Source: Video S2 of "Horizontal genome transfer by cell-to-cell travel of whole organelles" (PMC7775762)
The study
Earlier genetic work showed that plastid genomes can be exchanged between grafted plants. The authors graft tobacco (Nicotiana tabacum) stems or callus and use live confocal and electron microscopy to ask by what cellular route this happens.

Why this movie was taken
It is one of a pair comparing plastid behaviour in living callus cells under two growth conditions. Here callus was incubated in darkness without an external carbon source (starvation); the companion, Video S1, shows callus with light and sucrose. Single confocal view, one panel. The legend does not give the genotype or colours. In the paper's figures dsRed made inside the plastids (line Pt-spec:dsRed) is usually shown green and chlorophyll red, so the green spots are probably dsRed-labelled plastids and the faint red probably chlorophyll; the grey outlines are probably cell walls stained with calcofluor white. These assignments are not certain. 154 frames; frame interval, total duration and scale are not stated, and no clock or scale bar is visible in the first and last frames.

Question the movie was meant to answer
How do plastids behave over time, in position and movement, in callus cells kept in the dark without supplied sugar?

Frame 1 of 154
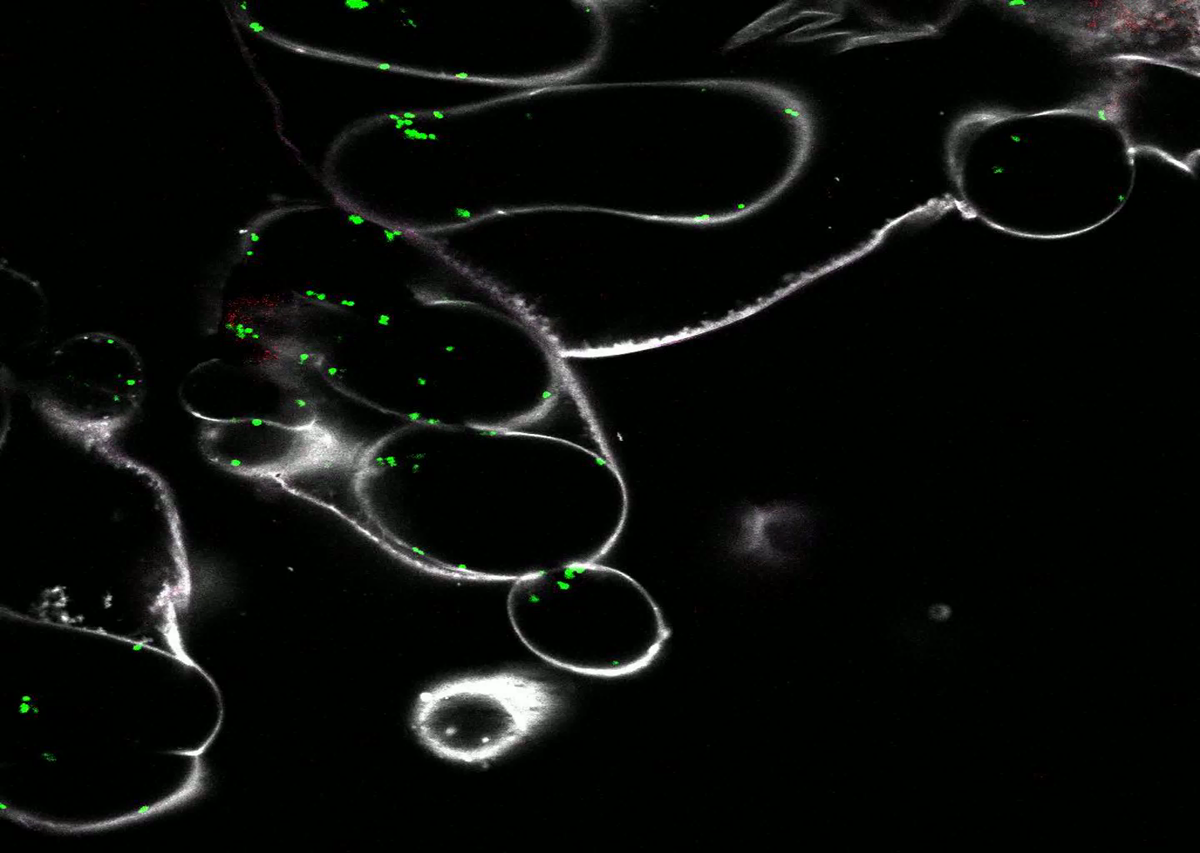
These are tobacco callus cells, wound-type tissue of loosely joined, swollen cells with air or medium between them; their walls, probably outlined by calcofluor white, touch neighbours only over short stretches. Each large cell seems to be mostly vacuole, which would explain its empty interior and confine the cytoplasm to a thin layer beneath the wall plus strands crossing the vacuole. The plastids, probably marked by dsRed made inside them, sit in that cytoplasm: many lie singly against walls, while others gather in small groups away from the wall in this optical section, perhaps around a nucleus or in a strand. Chlorophyll signal is faint and patchy, so these are probably poorly greened plastids rather than mature chloroplasts.

In other plant cells, plastids are moved and anchored largely by actin, and streaming runs on ATP-driven myosin. Starvation in darkness removes both photosynthesis and supplied sugar, leaving cells to live on reserves. The movie asks whether plastids then travel, stall or settle at the periphery, which matters because a plastid near a shared wall is better placed to reach a neighbour.

At this moment plastids are sparse, compact and unevenly distributed, with one cluster beside a cell-cell contact in the small round cell. A single frame cannot show whether they are moving.

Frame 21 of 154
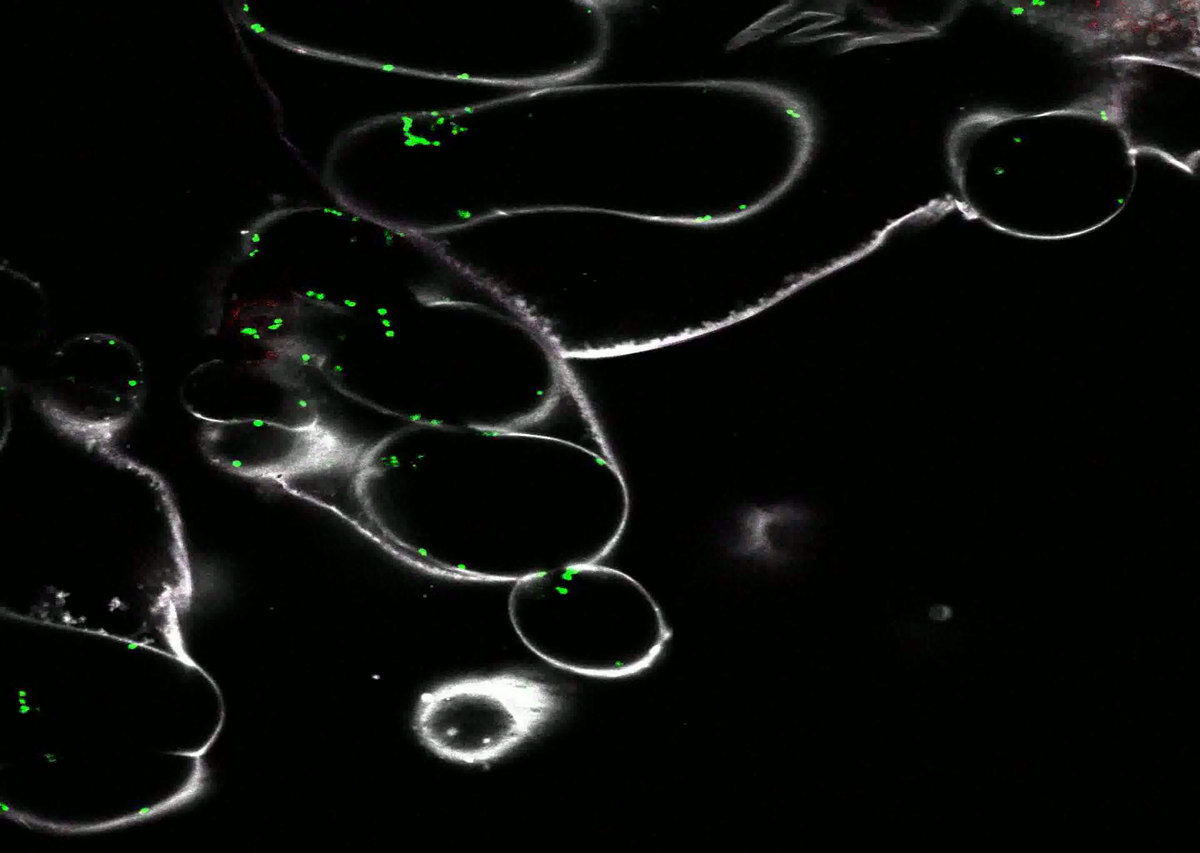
The plastids are clearly mobile, most of all away from the walls: only about a fifth of the interior plastids or groups still cover half of their starting area at the end, against nearly three quarters of those beside walls. In the elongated cell, two neighbouring groups near one end draw together step by step into a bent, nearly continuous cluster, and small, dimmer plastids appear beside it, probably entering the optical section from above or below. In the cell below, a compact group opens into a short row, two single plastids leave the section, and a clump at the upper wall strings out and travels along that wall by about three plastid widths. The large interior group of the upper-edge cell leaves the section within about 15 frames.

The walls stay almost in place, so this is movement within the cytoplasm rather than drift of the tissue. Such separate, uncoordinated shifts fit transport along cytoskeletal tracks or reshaping of cytoplasmic strands better than bulk streaming, though without a frame interval their speed is unknown. The plastids at the contact of the small round cell remain there, with slight regrouping, suggesting tethering or slow local cytoplasm. In the fed companion, plastid outlines overlap by about 73% over the same number of frames, against 34% here, so the starved plastids move more, if both were filmed at the same rate and magnification.

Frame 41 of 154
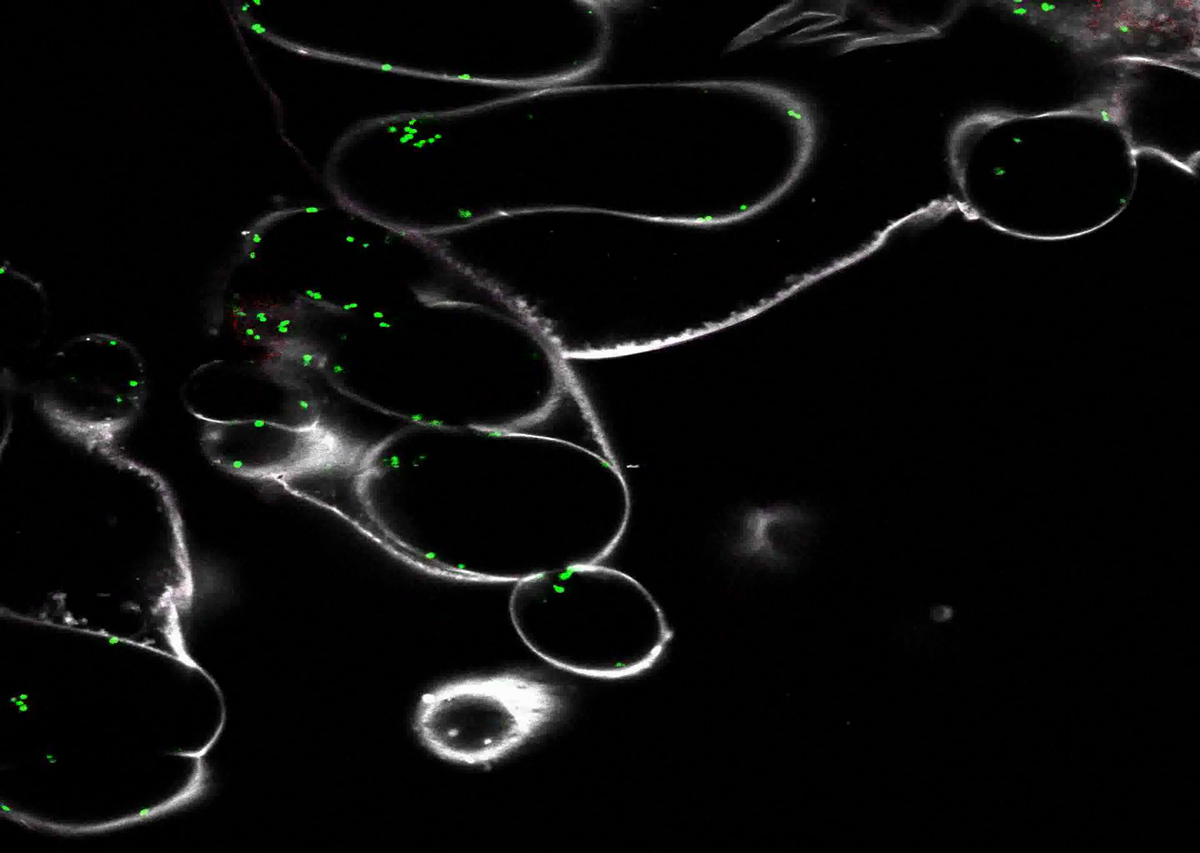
The plastids keep regrouping, and the cluster in the elongated cell proves reversible: its bent chain first rounds into an open arc around an unlabelled space, then loosens into separate bodies, with fewer left in the section. The plastids had therefore gathered without lasting fusion. The arc could follow cytoplasm around a nucleus or a strand junction, but neither is labelled, and some plastids may simply have left the focal plane.

In the cell below, the far end shows quicker turnover: one plastid near the wall is joined by others until three are visible, then nearly all fade or leave. The peripheral cytoplasm there apparently still carries plastids, probably along actin, although movement in depth cannot be excluded. Near the chlorophyll-bearing patch, tight groups spread into scattered plastids.

Many other wall-side plastids barely move, and those at the small round cell's contact stay put. Transport thus persists in starved cells but is patchy, suggesting local differences in anchoring or motor activity rather than a general stop.

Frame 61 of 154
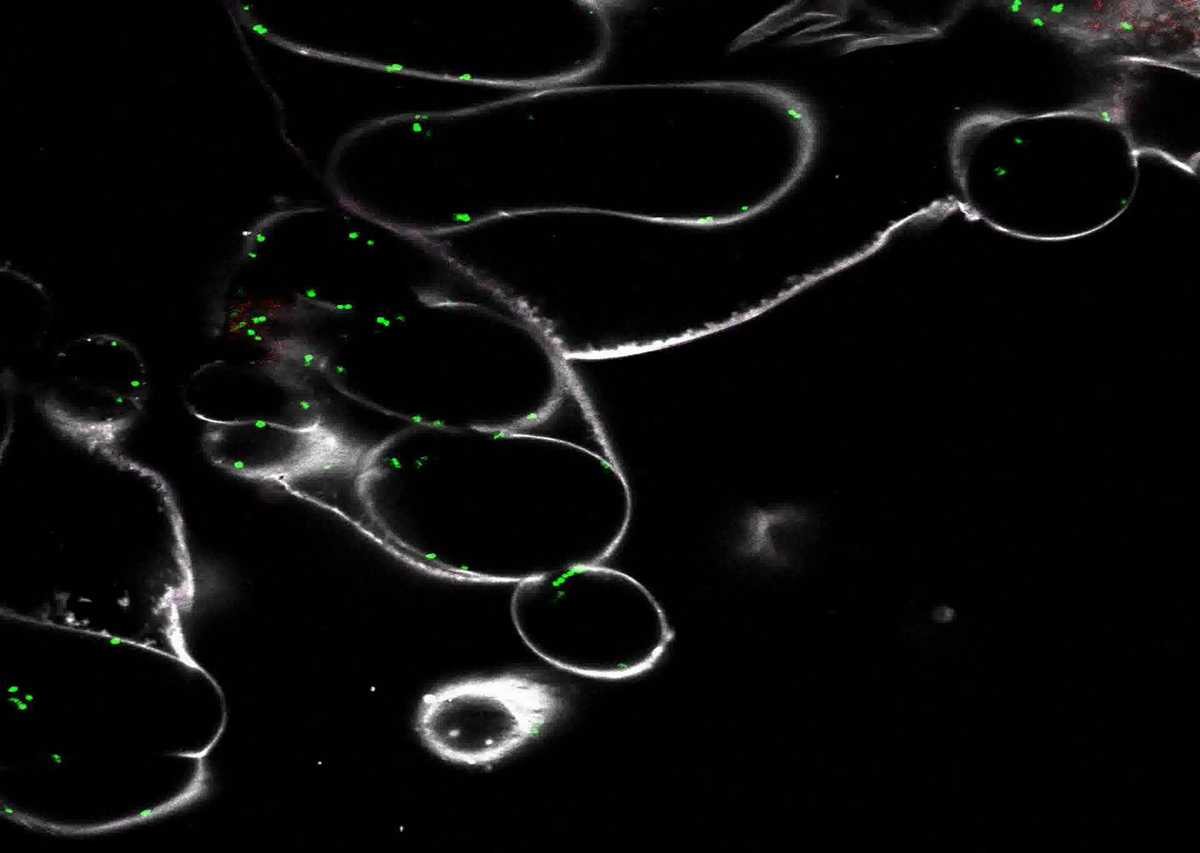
Plastid movement remains intermittent and differs from cell to cell. In the elongated cell, the loosened cluster drops quickly from about ten plastids to two or three, and this remnant then holds its place. No plastids are seen streaming away along the walls, so most probably moved above or below the section with their cytoplasm.

In the cell below, a dim plastid appears near the curved inner wall, then brightens as it slides between one and two plastid widths toward the neighbouring cell and slows against the wall. A faint spot further up the cell one frame earlier may be the same plastid arriving in a rapid run, but a second plastid entering from another depth would look alike. The slide and stop fit transport through the cortical cytoplasm followed by anchoring, though no cytoskeleton is labelled. Near the chlorophyll patch, plastids gather briefly, then spread or leave.

At the small round cell's contact, the plastids stay at the site but line up into a short row reaching inward from the wall, perhaps along a cytoplasmic strand. No plastid is seen crossing the walls.

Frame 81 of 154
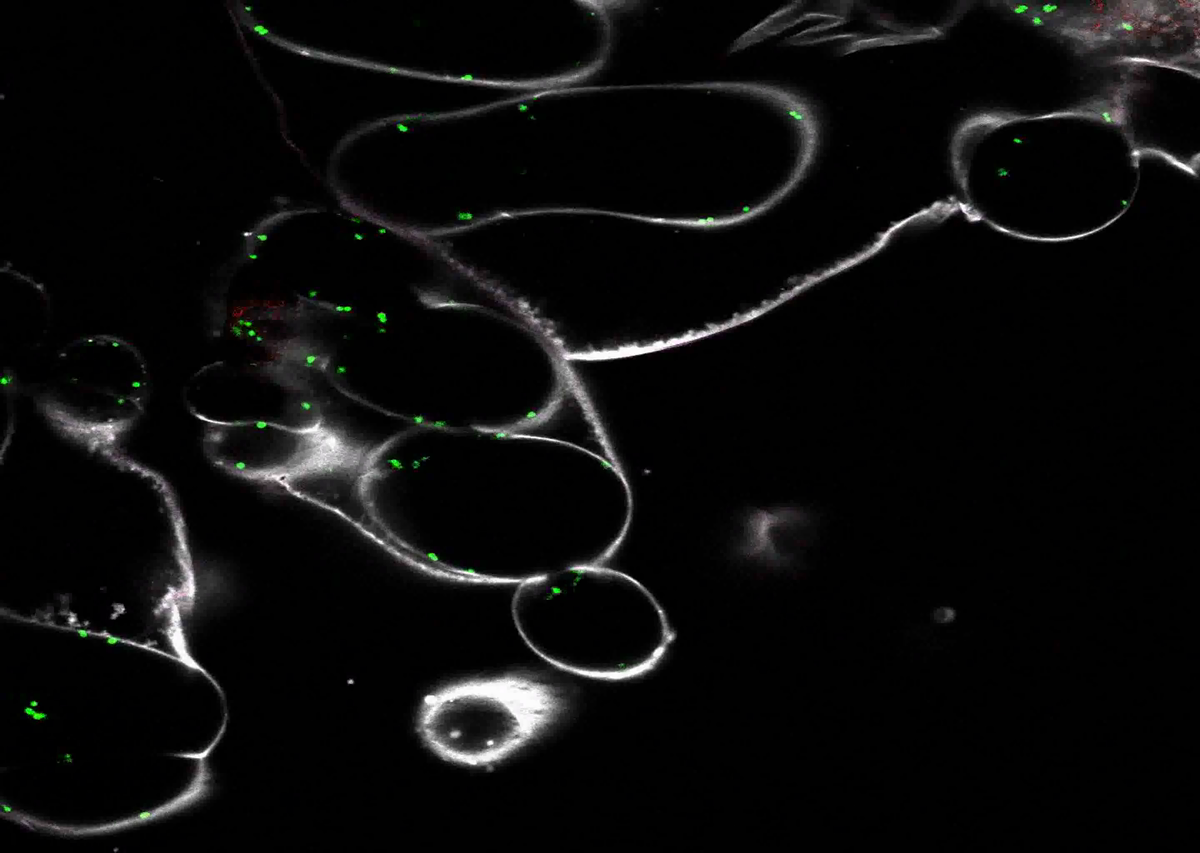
Plastids in the cell interiors keep shifting while most beside the walls hold roughly their positions: about a fifth of interior plastids or groups, but more than half of the wall-side ones, keep half of their area in place. In the elongated cell, the cluster's remnant gives up its hold and creeps toward the rounded end by nearly two plastid widths, while another plastid appears further along the same side. This suggests that cytoplasm is carrying plastids back into the peripheral layer, although the second may have entered from another depth.

In the large cell at the tissue's lower edge, four loosely spaced plastids string into a short chain, then bunch tightly, and the hindmost shift by about four plastid widths. Moving as a group suggests they share one cytoplasmic strand or pocket that is itself reshaping. A second plastid comes into view beside the one on that cell's upper wall and stays, consistent with capture in cortical cytoplasm.

The row in the small round cell shortens toward the wall and almost fades from the section; then one brighter body reappears further inward, leaving two separate groups near the contact. This probably reflects the shared cytoplasm shifting in depth. No plastid visibly crosses a wall.

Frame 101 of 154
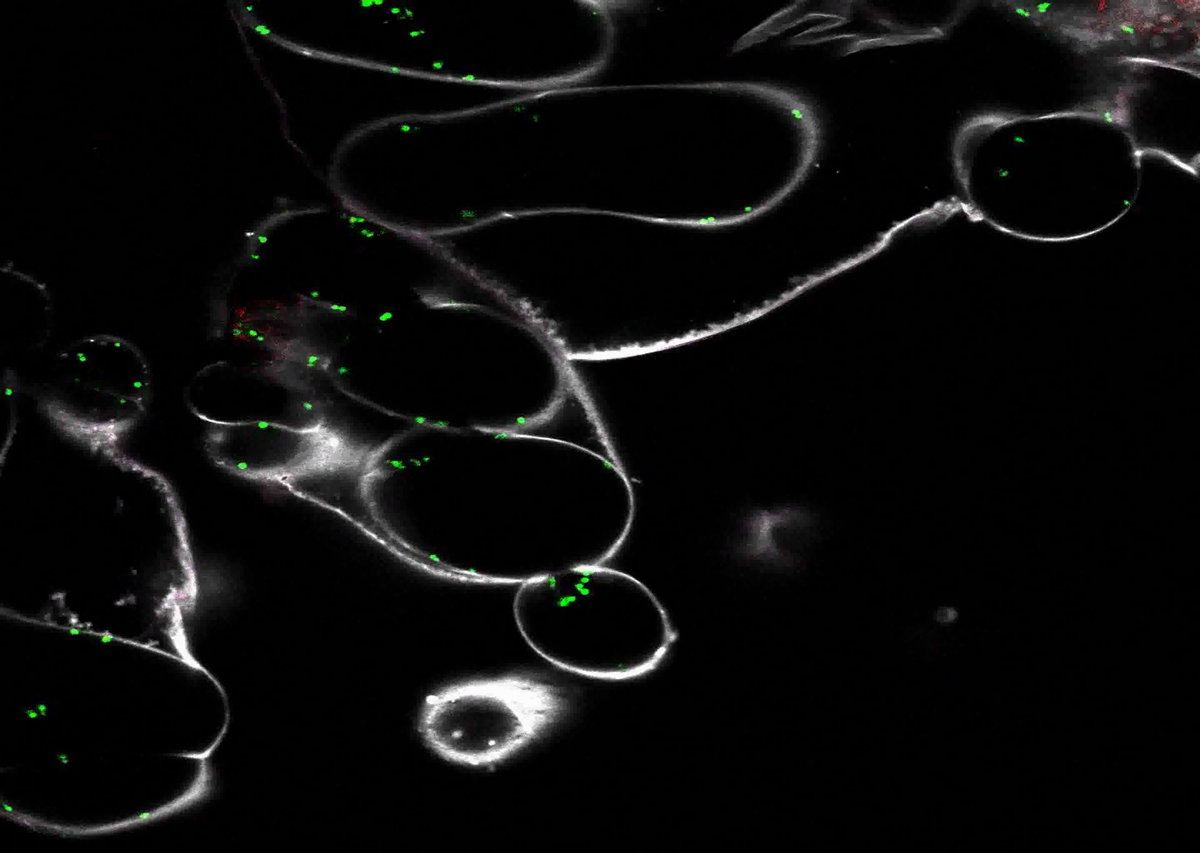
The small round cell and the upper-edge cell now show the clearest plastid traffic. In the small round cell, the two groups near the contact first give way to one bright, compact clump. A chain of plastids then builds between the clump and the wall, until they form a hooked row around an unlabelled space. This stepwise build-up fits a cytoplasmic strand or perinuclear pocket carrying plastids and shifting through the section; arrival from other depths probably explains much of the increase, so it need not mean division. Gathering beside the contact shows proximity to the neighbour, not transfer.

In the upper-edge cell, the interior is empty of plastids for only the first few frames. A pair enters about halfway through and moves inward, others join it, and by the end a larger group follows while one plastid appears close to the lower wall. They come in along a common line, probably in a moving cytoplasmic strand. Several more plastids line up along the upper wall of the cell holding the chlorophyll patch, while the bunch in the lower-edge cell loosens slightly.

Most other wall-side plastids hold position, so starved cells combine bursts of transport with plastids that stay at the periphery.

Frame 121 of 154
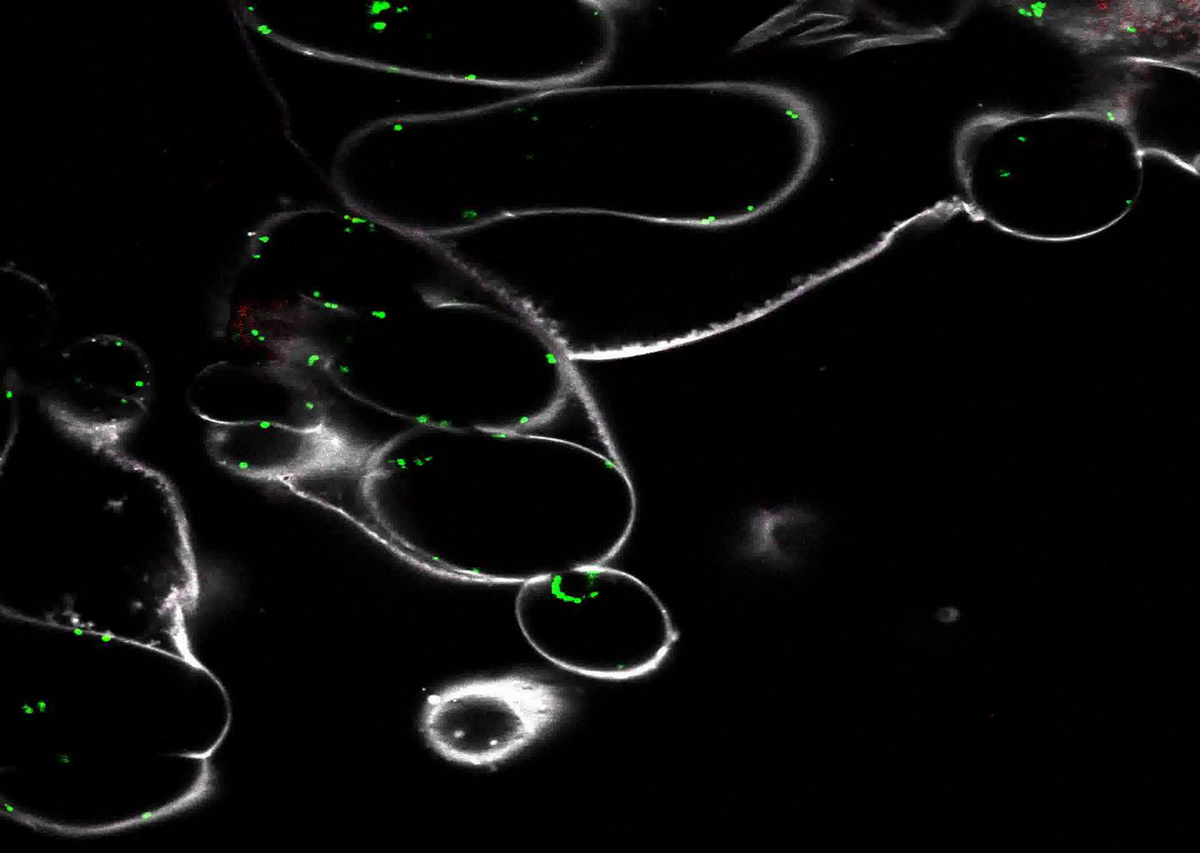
In the small round cell, the plastids settle into a cup around a rounded, unlabelled space pressed against the contact wall. The hooked row opens early into a U with plastids on both sides. The side facing the cell interior then fills into a nearly continuous arc, while the opposite flank thins and dims. This curvature strengthens the perinuclear reading over a simple strand: in leaf epidermis, 99% of cells had at least one plastid touching the nucleus (PMC5498514), and here a nucleus probably lies against that wall, although none is stained. The later changes are gradual, so the arc seems fairly stable.

In the cell holding the chlorophyll patch, a plastid appears at the far wall soon after the interval begins and stays, as if captured in cortical cytoplasm, though it probably arrived from another depth. The group in the upper-edge cell does not settle: it more than doubles within a few frames as a dense clump comes into view, falls to about a third of that, then partly recovers, as expected if the whole group moves in and out of the section. Most other plastids barely shift, so starved cells still rearrange local groups, and no plastid is seen crossing a wall.

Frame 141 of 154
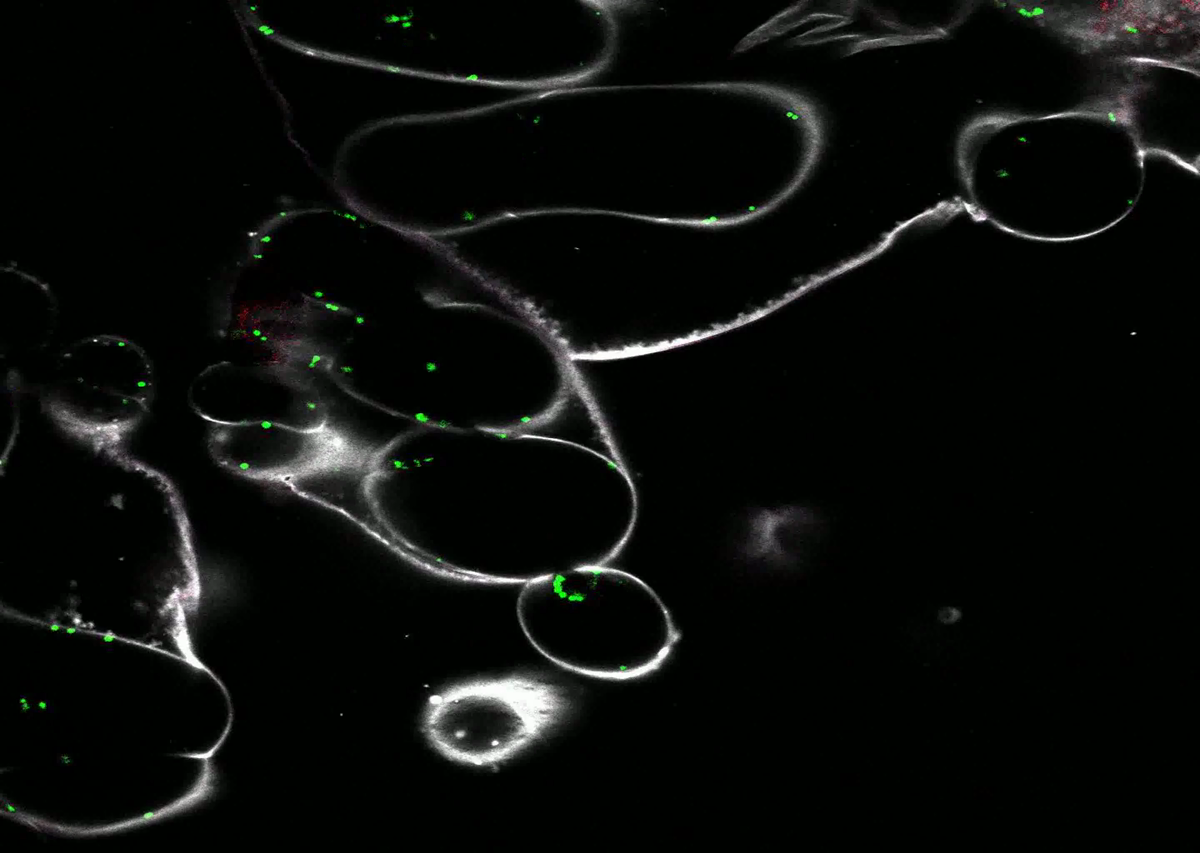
Plastid groups persist in these starved cells, but their members keep changing. In the small round cell, the cup beside the contact wall survives: its arc stays long for most of the interval, then shortens and bunches on one side while the opposite flank dims. This fits plastids held around a probable nucleus while that cytoplasm shifts slowly through the section.

In the cell holding the chlorophyll patch, the far-wall plastid that I read as captured disappears early, so its residence there was temporary. Later a dim plastid appears in the open interior and sharpens, probably carried in a fine strand crossing the vacuole. It could be a different plastid.

The group in the upper-edge cell enlarges, spreads, then quickly shrinks to a few, loosening or leaving the focal plane. In the lower-edge cell, the wall-side pair becomes three.

Many other plastids barely move, and none visibly crosses a wall, so anchoring at the periphery is common but reversible.

